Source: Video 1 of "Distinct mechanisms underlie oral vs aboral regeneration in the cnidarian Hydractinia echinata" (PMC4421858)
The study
The authors cut off the head or the stolon (the tube joining polyps in a colony) of polyps of the colonial marine cnidarian Hydractinia echinata, and study which cells and genes take part in regeneration.

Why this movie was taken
To follow single living stem cells (interstitial cells, i-cells) after head removal. The transgenic polyp expresses GFP under the Piwi1 genomic control elements, reporting Piwi1-expressing i-cells; animals are mosaic, so only some i-cells are labelled. The polyp was cut from its colony, decapitated, embedded in low-melt agarose in seawater and filmed live, probably on the DeltaVision deconvolution microscope. Single greyscale panel, bright = GFP signal; the fainter haze is not explained. A green circle, apparently added by the authors, marks one cell. The rounded end at the top is probably the cut head end, but this is not labelled. 37 frames; the methods give 5 min between images (about 3 h in all if this applies). Time since decapitation is not stated. Scale bar 40 µm.

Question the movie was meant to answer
What do individual GFP-positive cells do in the hours after decapitation, including their position, shape and number?

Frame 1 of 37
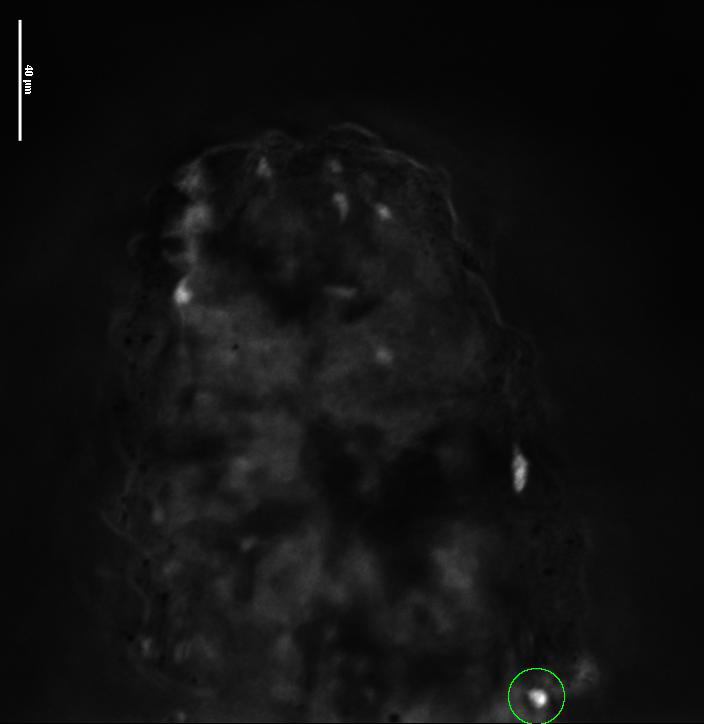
This is the stump of a Hydractinia polyp, a tube of two epithelial layers, outer epidermis and inner gastrodermis, separated by thin mesoglea and surrounding a gut cavity. The i-cells sit in the spaces between epidermal epithelial cells. From other work, they are migratory stem cells that supply neurons, stinging cells and germ cells, among others. In an intact feeding polyp they are concentrated in the lower body column and are scarce in the head. Decapitation therefore raises the question of where the cells for a new head come from: i-cells could travel to the wound, proliferate locally, or both.

The stump already ends in a rounded tip without a gaping hole in this plane, so the wound has probably contracted or sealed. Piwi1-reporter cells are sparse, as expected in a mosaic. The circled i-cell lies roughly 190 µm below the tip, compact and about 6 µm across. Further up the same flank, another labelled cell is spindle-shaped, about 15 µm long and aligned with the body axis, a form that suits migration but does not prove it. Several weaker cells already lie near the tip; because GFP persists, some could be i-cell progeny. The diffuse interior haze is probably autofluorescence or out-of-focus gut tissue.

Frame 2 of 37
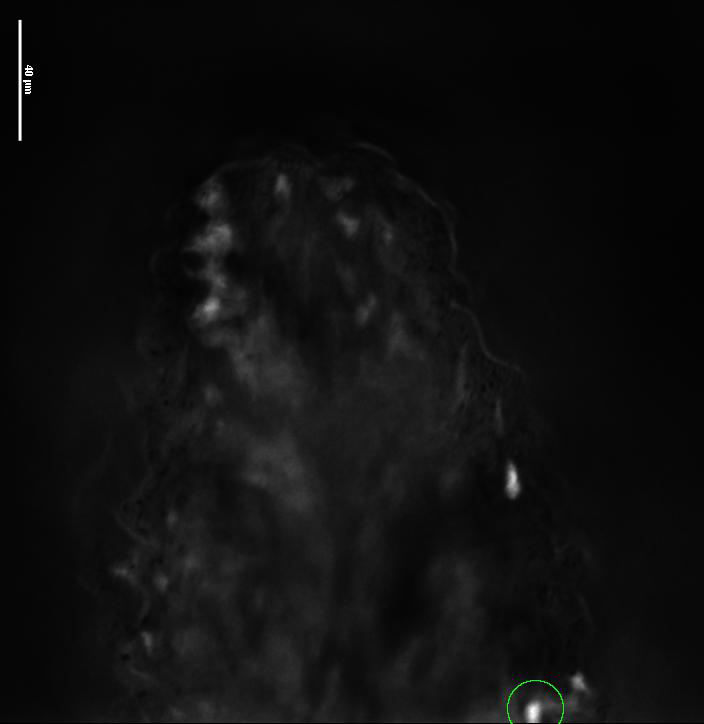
The polyp stump shifts and changes shape as a whole, and the labelled cells are carried with it. The tip recedes about 6 µm toward the base, and the upper body narrows as one flank draws inward. Epitheliomuscular cells, which act against the fluid-filled gut, are the likely cause, though passive drift in the agarose could contribute. The interior haze rearranges too, probably as gut tissue moves through the focal plane, so cells that seem to appear or vanish near the tip cannot be read as births or arrivals.

The circled i-cell moves about 5 µm away from the wound, but its spacing from the neighbouring labelled cell stays near 18 µm, so there is no sign yet of migration through the epidermis. It now looks elongated along the body axis, at least 7 µm long, with its lower end out of view. This could be early polarization for movement or just a tilt in the tissue. The spindle-shaped cell keeps its axial alignment.

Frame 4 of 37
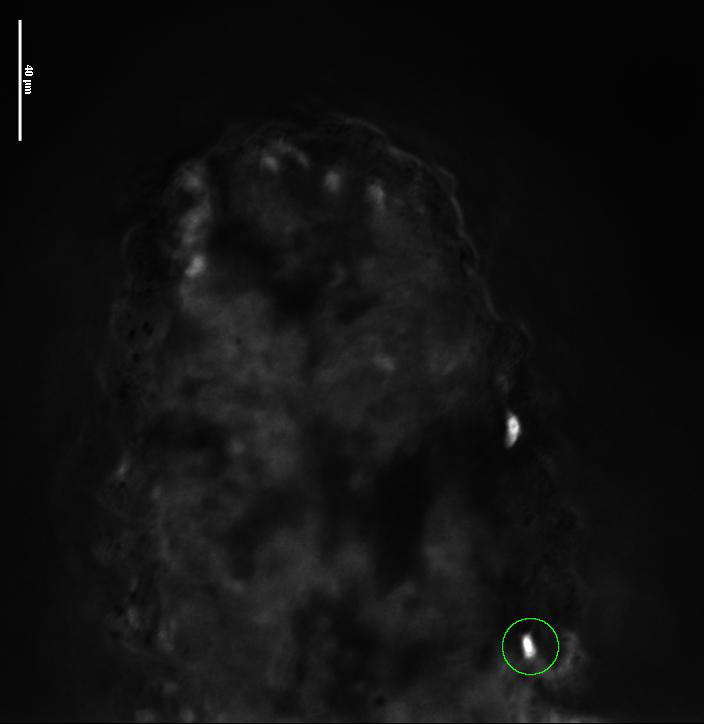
The stump reverses its earlier recession and narrowing: the tip advances about 9 µm, the upper body broadens and its flank bulges out again. This back-and-forth fits epitheliomuscular cells contracting and relaxing around the fluid-filled gut, more than steady drift.

The circled i-cell shifts about 22 µm toward the wound, but most of this is carriage by the tissue, since the spindle-shaped cell moves about 17 µm the same way. The two close on each other by only about 5 µm, from roughly 77 to 72 µm, after briefly being slightly further apart. Both also end nearer the tip by a similar fraction, about 7–8%, as expected if the body wall between them shortened. Active migration therefore remains unproven. The circled cell draws level with its now-blurred neighbour, a possible hint of relative movement, though that cell is too indistinct to serve as a landmark.

The whole circled cell is now visible as a rod about 8 µm long, nearly aligned with the body axis, so the elongation is real, in projection at least. Neither bright cell has divided.

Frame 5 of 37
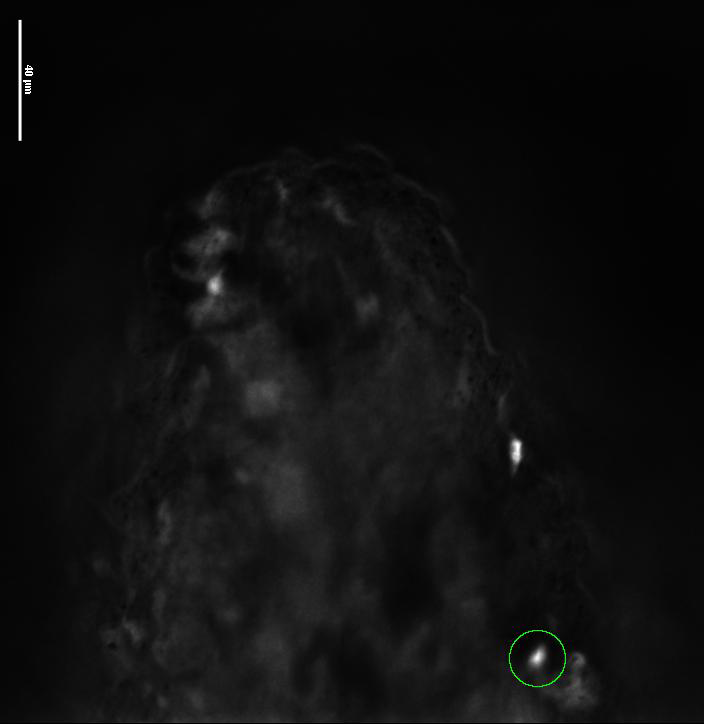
The stump retracts again, its tip dropping about 10 µm as the upper body narrows. Shortening and narrowing together fit body-wall contraction pushing gut fluid toward the base, though a change in the plane of focus could also contribute.

Against this motion, the circled i-cell lags: it moves only about 4 µm baseward, while the spindle-shaped cell moves about 8 µm, so their spacing falls from about 72 to 68 µm. Wall compression could explain that alone, but the blurred neighbour at almost the same level moves baseward roughly 7 µm. The i-cell has therefore moved only about 3 µm headward relative to it, a weak addition to the earlier hint of active migration. The neighbour may lie at another depth and its outline changes, so this is not proof.

The circled cell's long axis now tilts the opposite way and its outline softens, through reshaping or rotation out of focus. The spindle-shaped cell has a sharper taper toward the base, perhaps a trailing end. Neither has divided.

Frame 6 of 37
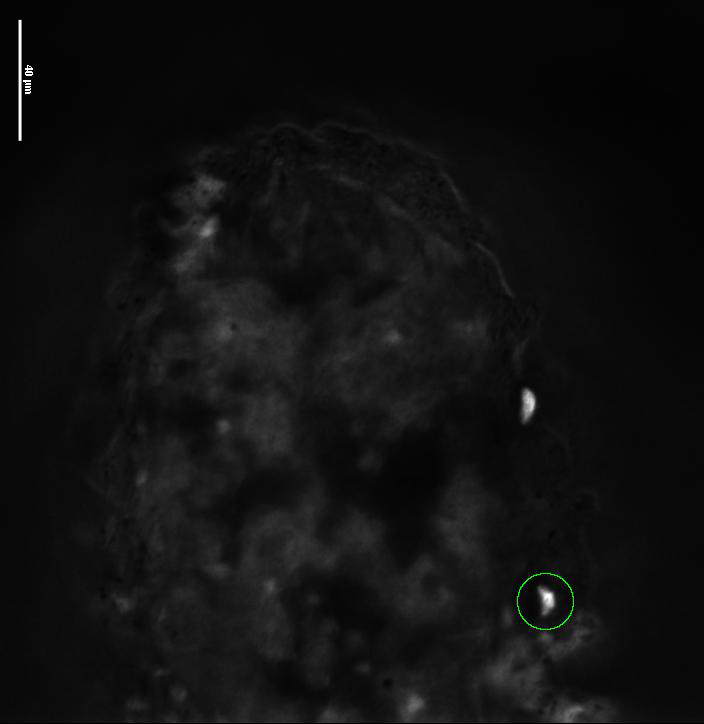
The stump swells and pushes headward again: its tip advances about 7 µm and the upper body broadens, as expected if epitheliomuscular cells relax and gut fluid fills the upper body. Tissue deeper in the stump also moves up into view.

The circled i-cell travels about 19 µm headward and the spindle-shaped cell about 15 µm, closing their spacing from roughly 68 to 65 µm. That spacing has now fallen through extension and retraction alike, which would suit steady migration. However, both cells also end about 7–8% nearer the tip, so shortening of a widening body wall can still account for it. The blurred neighbour has changed too much to settle the question.

The circled i-cell is now angular, about 10 µm long, with a point toward the head that could be a protrusion. The upper cell has become a half-moon, its basal taper blunter, which weakens the idea of a stable trailing end. Both may be reshaping or turning in focus; neither has divided.

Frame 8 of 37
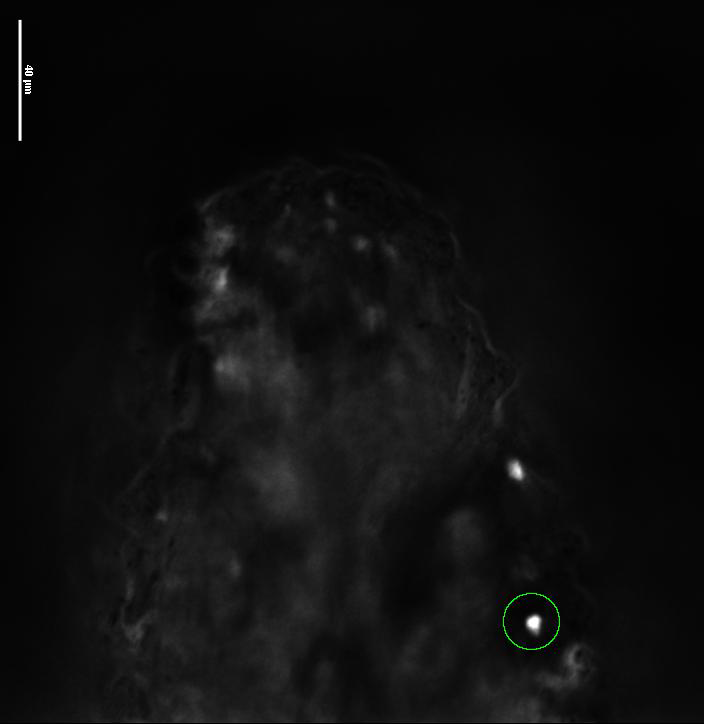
The two labelled i-cells on the flank approach each other sharply, from about 65 to 51 µm apart, and uniform body-wall shortening no longer explains it. At first the tip still advances slightly, yet the upper cell drops about 8 µm baseward while the circled i-cell edges headward. The stump then contracts and narrows, carrying both toward the base. Overall, the upper cell ends about 10 µm farther from the tip and the circled cell about 3 µm nearer.

Between a flank fold and a textured patch beside the circled cell, the wall shortens by roughly 9%, against 21% for the cell spacing. This strengthens the case for relative movement, though mostly by the upper cell, and perhaps too fast to be crawling alone; local wall sliding or rotation may contribute.

Both cells become compact, and the circled one loses its headward point, so that possible protrusion did not last. Neither visibly divides. New spots near the tip may simply have entered focus.

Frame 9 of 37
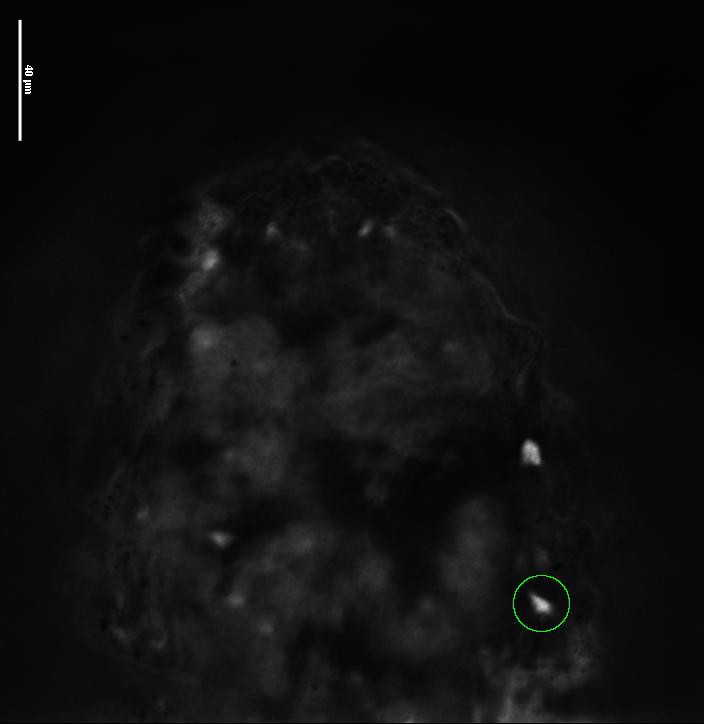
The stump widens and extends again, its tip rising about 4–5 µm, probably as the body-wall muscle relaxes and gut fluid refills the upper body. The flank fold swings outward and about 13 µm headward, while the upper labelled cell and circled i-cell rise only about 6 and 7 µm. The wall is therefore moving unevenly along its length.

The spacing between the two cells nevertheless stays at about 50 µm. If reversible contraction alone had drawn them together, re-expansion should have separated them again, so some of the earlier approach probably reflects lasting relative movement. Non-uniform stretching or slow local recoil could still explain it.

The circled i-cell changes from compact to a wedge about 9 µm long, pointing headward and inward. This may be a renewed protrusion, but rotation is possible. The upper cell becomes bell-shaped, with a broad basal side. Neither has divided. A pair of labelled cells near the tip is carried headward together, while the spot brightening on the opposite flank has probably entered focus.

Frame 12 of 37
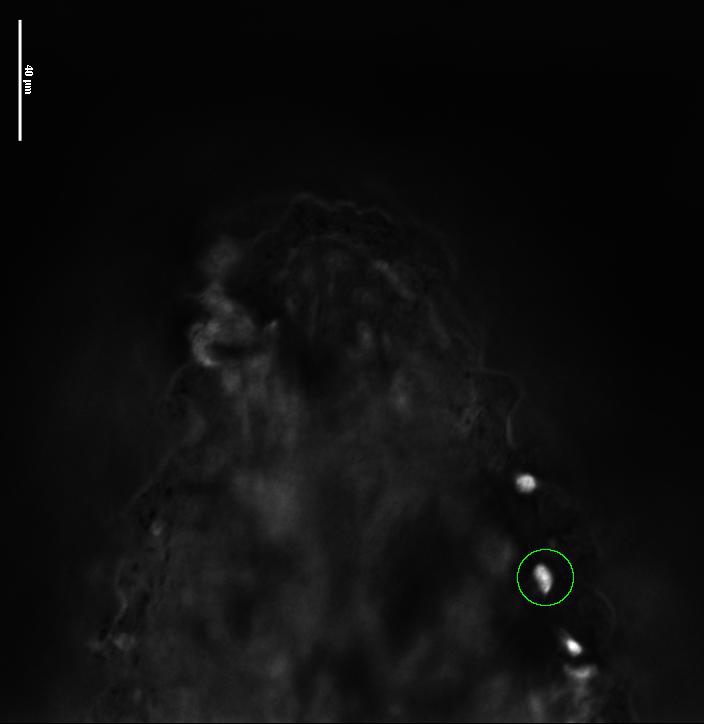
The circled i-cell gains on the upper labelled cell at every step, their spacing falling from about 50 to 45, 38 and 32 µm. At first the tip stays nearly level and the upper cell keeps its distance from the flank fold, while the circled cell advances about 11 µm headward. This shifts most of the relative motion to the circled cell, unlike the earlier approach. Migration becomes more plausible, but a faint spot just ahead of it keeps pace and the textured flank below also rises, so local wall shortening or sliding probably contributes. The stump then contracts sharply, its tip dropping about 17 µm, which can explain much of the last approach.

The circled cell briefly extends a thin headward process, reaching about 12 µm overall, then becomes a plump oval tapering baseward. This suggests a short-lived protrusion. The upper cell rounds up. Neither visibly divides; bright cells below emerge within the textured flank, probably through tissue movement into focus.

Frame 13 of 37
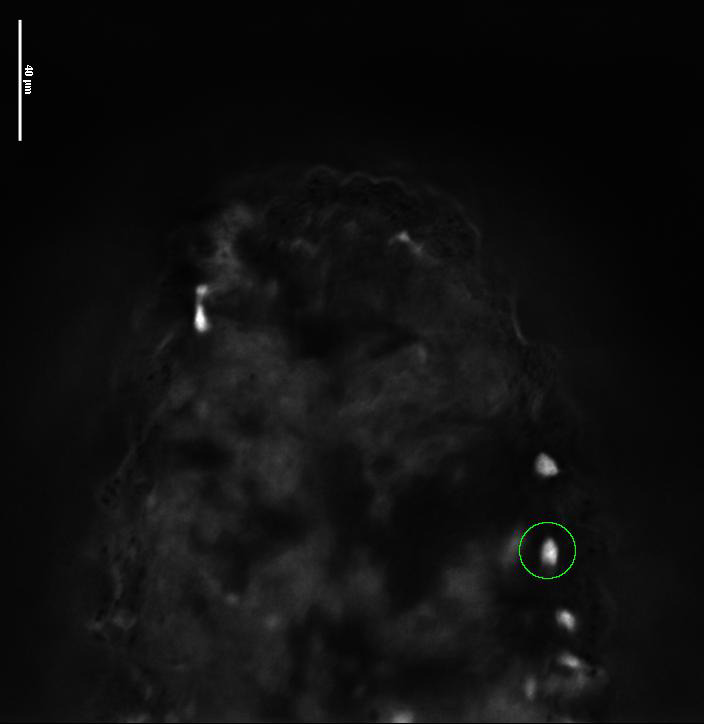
The stump re-extends and widens after its sharp contraction, its tip rising about 9 µm, probably as the body-wall muscle relaxes and gut fluid refills the upper body. Even so, the circled i-cell and the upper labelled cell do not spring apart: their spacing falls again, from about 32 to 29 µm. Contraction alone therefore looks less likely to explain their last approach.

The circled cell rises about 9 µm and the upper cell only about 6 µm. However, the labelled cell just below the circled one also rises about 9 µm, so the two may be riding on the same piece of wall, or both migrating. The circled cell also gets no nearer to the rising tip.

Its taper reverses, with a headward point and a blunt base, so the shape gives no stable polarity. The upper cell turns from round to angular. Neither divides. On the opposite flank, a dumbbell-shaped labelled body about 16 µm long reappears, probably returning to focus; it could be two touching cells or one cell with a process.

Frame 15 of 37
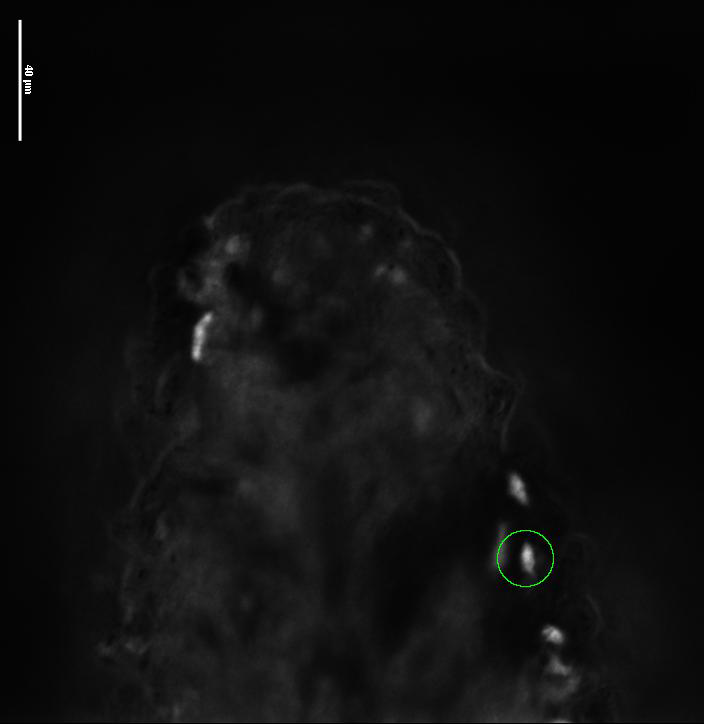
The circled i-cell now behaves most like a migrating cell. The gap to the upper labelled cell shrinks from about 29 to 24 µm, while the gap to the cell below grows from about 23 to 27 µm. Those two flanking cells stay 50–52 µm apart, so shortening of the whole segment cannot explain the shift. This also weakens the idea that the circled cell and the one below were riding together.

Most of the gain comes as the stump extends: the circled cell rises about 7 µm against 3–4 µm for its neighbours, and extends a narrow headward process. The stump then contracts, carrying all three baseward, yet the gain persists. The cell ends spindle-shaped with a basal tail, a sequence that fits crawling. Local wall sliding remains possible, since a blurred companion stays roughly level with it.

On the opposite flank, the dumbbell becomes a tapered body, then a continuous curved rod, favouring one process-bearing cell over two. No division is visible.

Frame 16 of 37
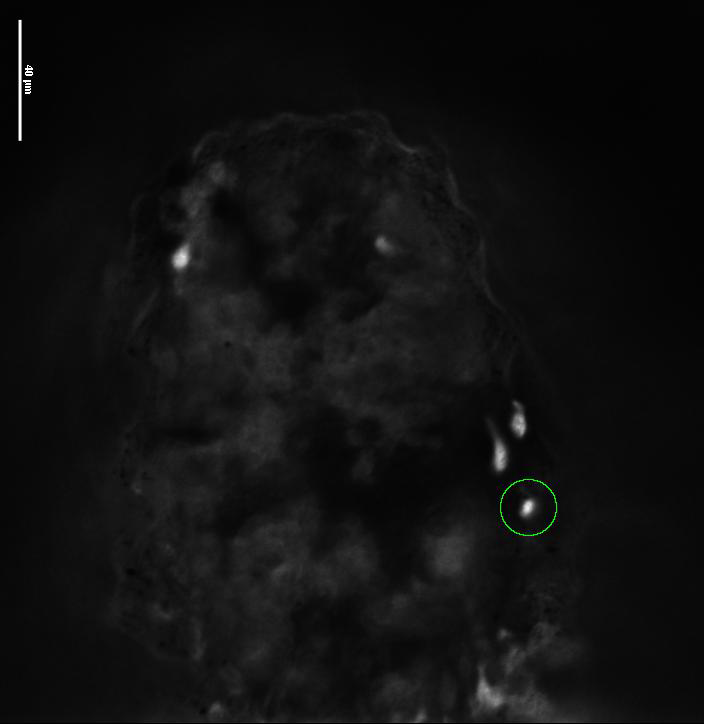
The stump extends strongly, probably through body-wall relaxation and gut refilling, and this time the circled i-cell lags behind. The tip and upper labelled cell both rise about 23 µm, but the circled cell only about 17 µm. Its gap to the upper cell reopens from about 23 to 29 µm, cancelling the recent gain on that cell. Part of that gain was therefore reversible, and stretching or sliding of the wall between the two cells may explain it. The circled cell has not clearly lost ground against deeper tissue, however: since the last similarly extended state it has risen about 8 µm, and the gut pattern about 6 µm.

The formerly blurred companion sharpens and advances about 30 µm, passing from roughly level with the circled cell to about 18 µm headward of it. It carries a long, thin headward process, which suits a migrating cell, although it may ride on a differently moving layer. The circled cell shortens from a spindle to a compact body 6–7 µm long. The companion was already visible, so the third sharp cell is no birth. The cell below can no longer be identified, removing a useful landmark.

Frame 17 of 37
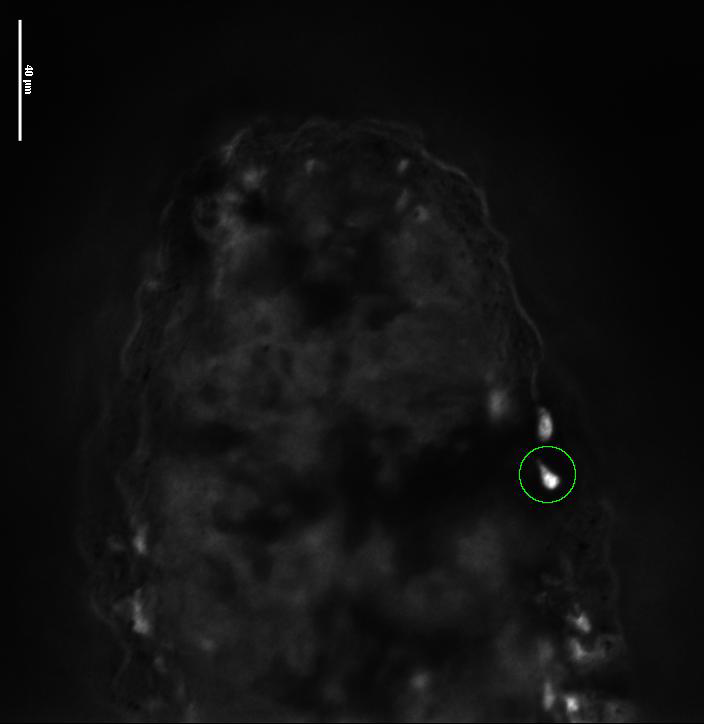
The circled i-cell makes its largest single advance relative to its surroundings so far, and active migration regains support. It rises about 10 µm headward while the upper labelled cell slips about 1 µm baseward, so their gap shrinks from about 29 to 18 µm, a new minimum. The tip also drops about 2 µm as the upper body widens. The circled cell therefore ends about 12 µm nearer the tip, whereas the upper cell keeps its distance of roughly 100 µm, so carriage by the whole stump does not explain the gain.

The reopened gap in my last note was thus temporary, and probably a local stretch. Part of this advance may be its recoil; the net gain across both intervals is only about 5 µm.

The compact cell becomes a teardrop about 11 µm long, its narrow process pointing headward and its bulk behind, as expected of a crawling cell with a leading protrusion. The companion, if it is the now-blurred cell, also moves headward, about 17 µm. No division is visible; new spots near the tip and lower flanks have probably entered focus.

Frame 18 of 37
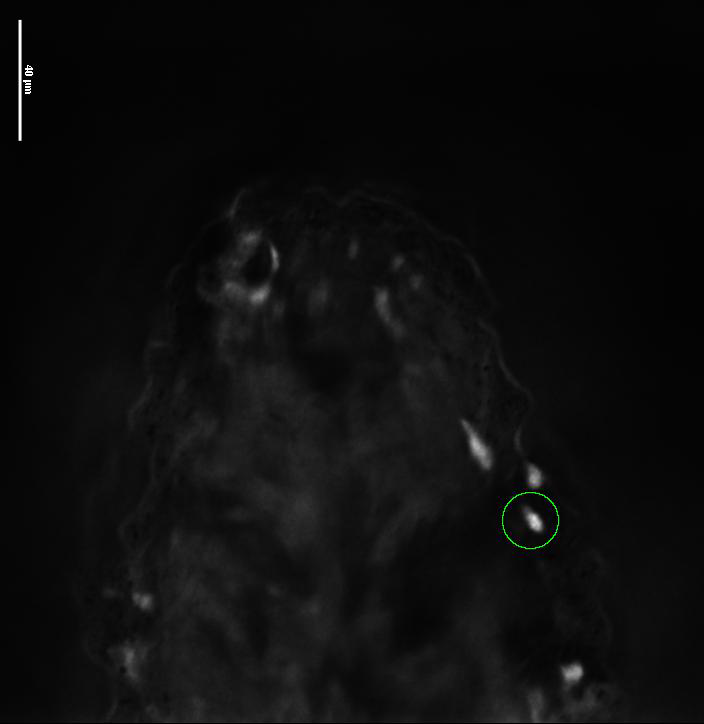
The stump contracts strongly, its tip dropping about 22 µm, most likely through shortening of the body-wall muscle. The circled i-cell is carried baseward less than its neighbours, about 14 µm against 17 µm for the upper labelled cell. Their gap closes from about 18 to 15 µm, another minimum. If the bright cell lower on the flank is the same in both frames, it also drops about 17 µm and stays about 67 µm from the upper cell. The circled cell would then have gained about 3 µm headward within a segment that did not shorten, which fits crawling better than simple compression.

However, the companion also drops about 14 µm and keeps about 30 µm from the circled cell. Both may be migrating, or both may ride on a layer sliding relative to the other cells.

The companion returns to focus as an 18 µm spindle with a long headward process, supporting its earlier polarity. The circled cell keeps its headward taper but shortens to about 9–10 µm. Neither divides.

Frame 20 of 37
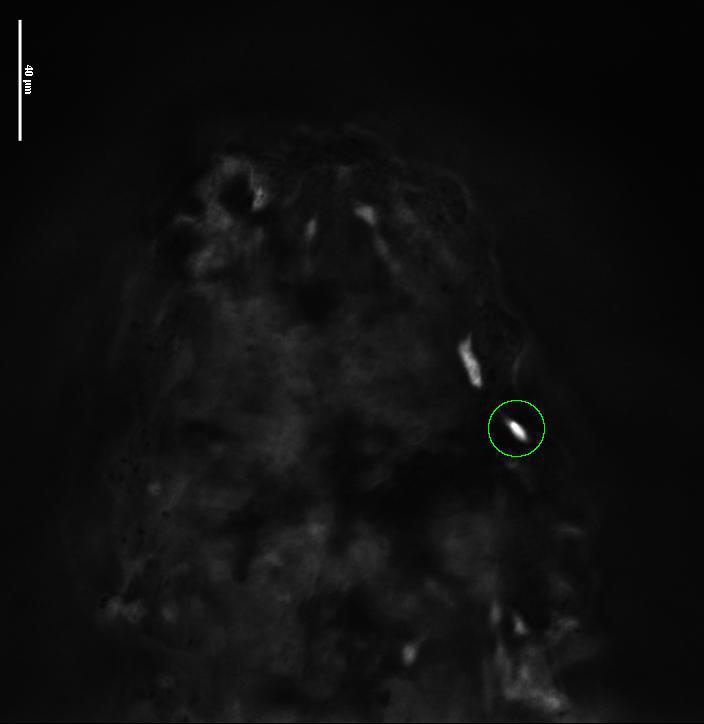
The stump re-extends strongly, its tip rising about 20 µm, as expected when body-wall muscle relaxes and gut fluid refills the upper body. The circled i-cell rises about 30 µm. It first outpaces the process-bearing companion by about 7 µm, then lags by 4–5 µm, so their gap falls from 31 to 23 µm and reopens to 27 µm. Both cells nevertheless end roughly 8–10 µm nearer the tip, although extension should have lengthened that distance. This suggests that both are advancing headward, so the small gain on the companion understates the circled cell's own movement.

The upper labelled cell fades. A dim smudge first remains at the basal end of the flank fold, where that cell sat, just headward of the circled cell; then it too is lost, probably out of focus. The circled cell stays clearly brighter than the upper cell had been and keeps its inward-tilted, tapered shape, which favours continuity. A faint smudge just below it leaves some doubt.

The circled cell becomes a slender spindle about 11 µm long. The companion extends a thin headward process with a swollen end, then becomes a thicker rod, suggesting that cytoplasm filled the process. Neither visibly divides.

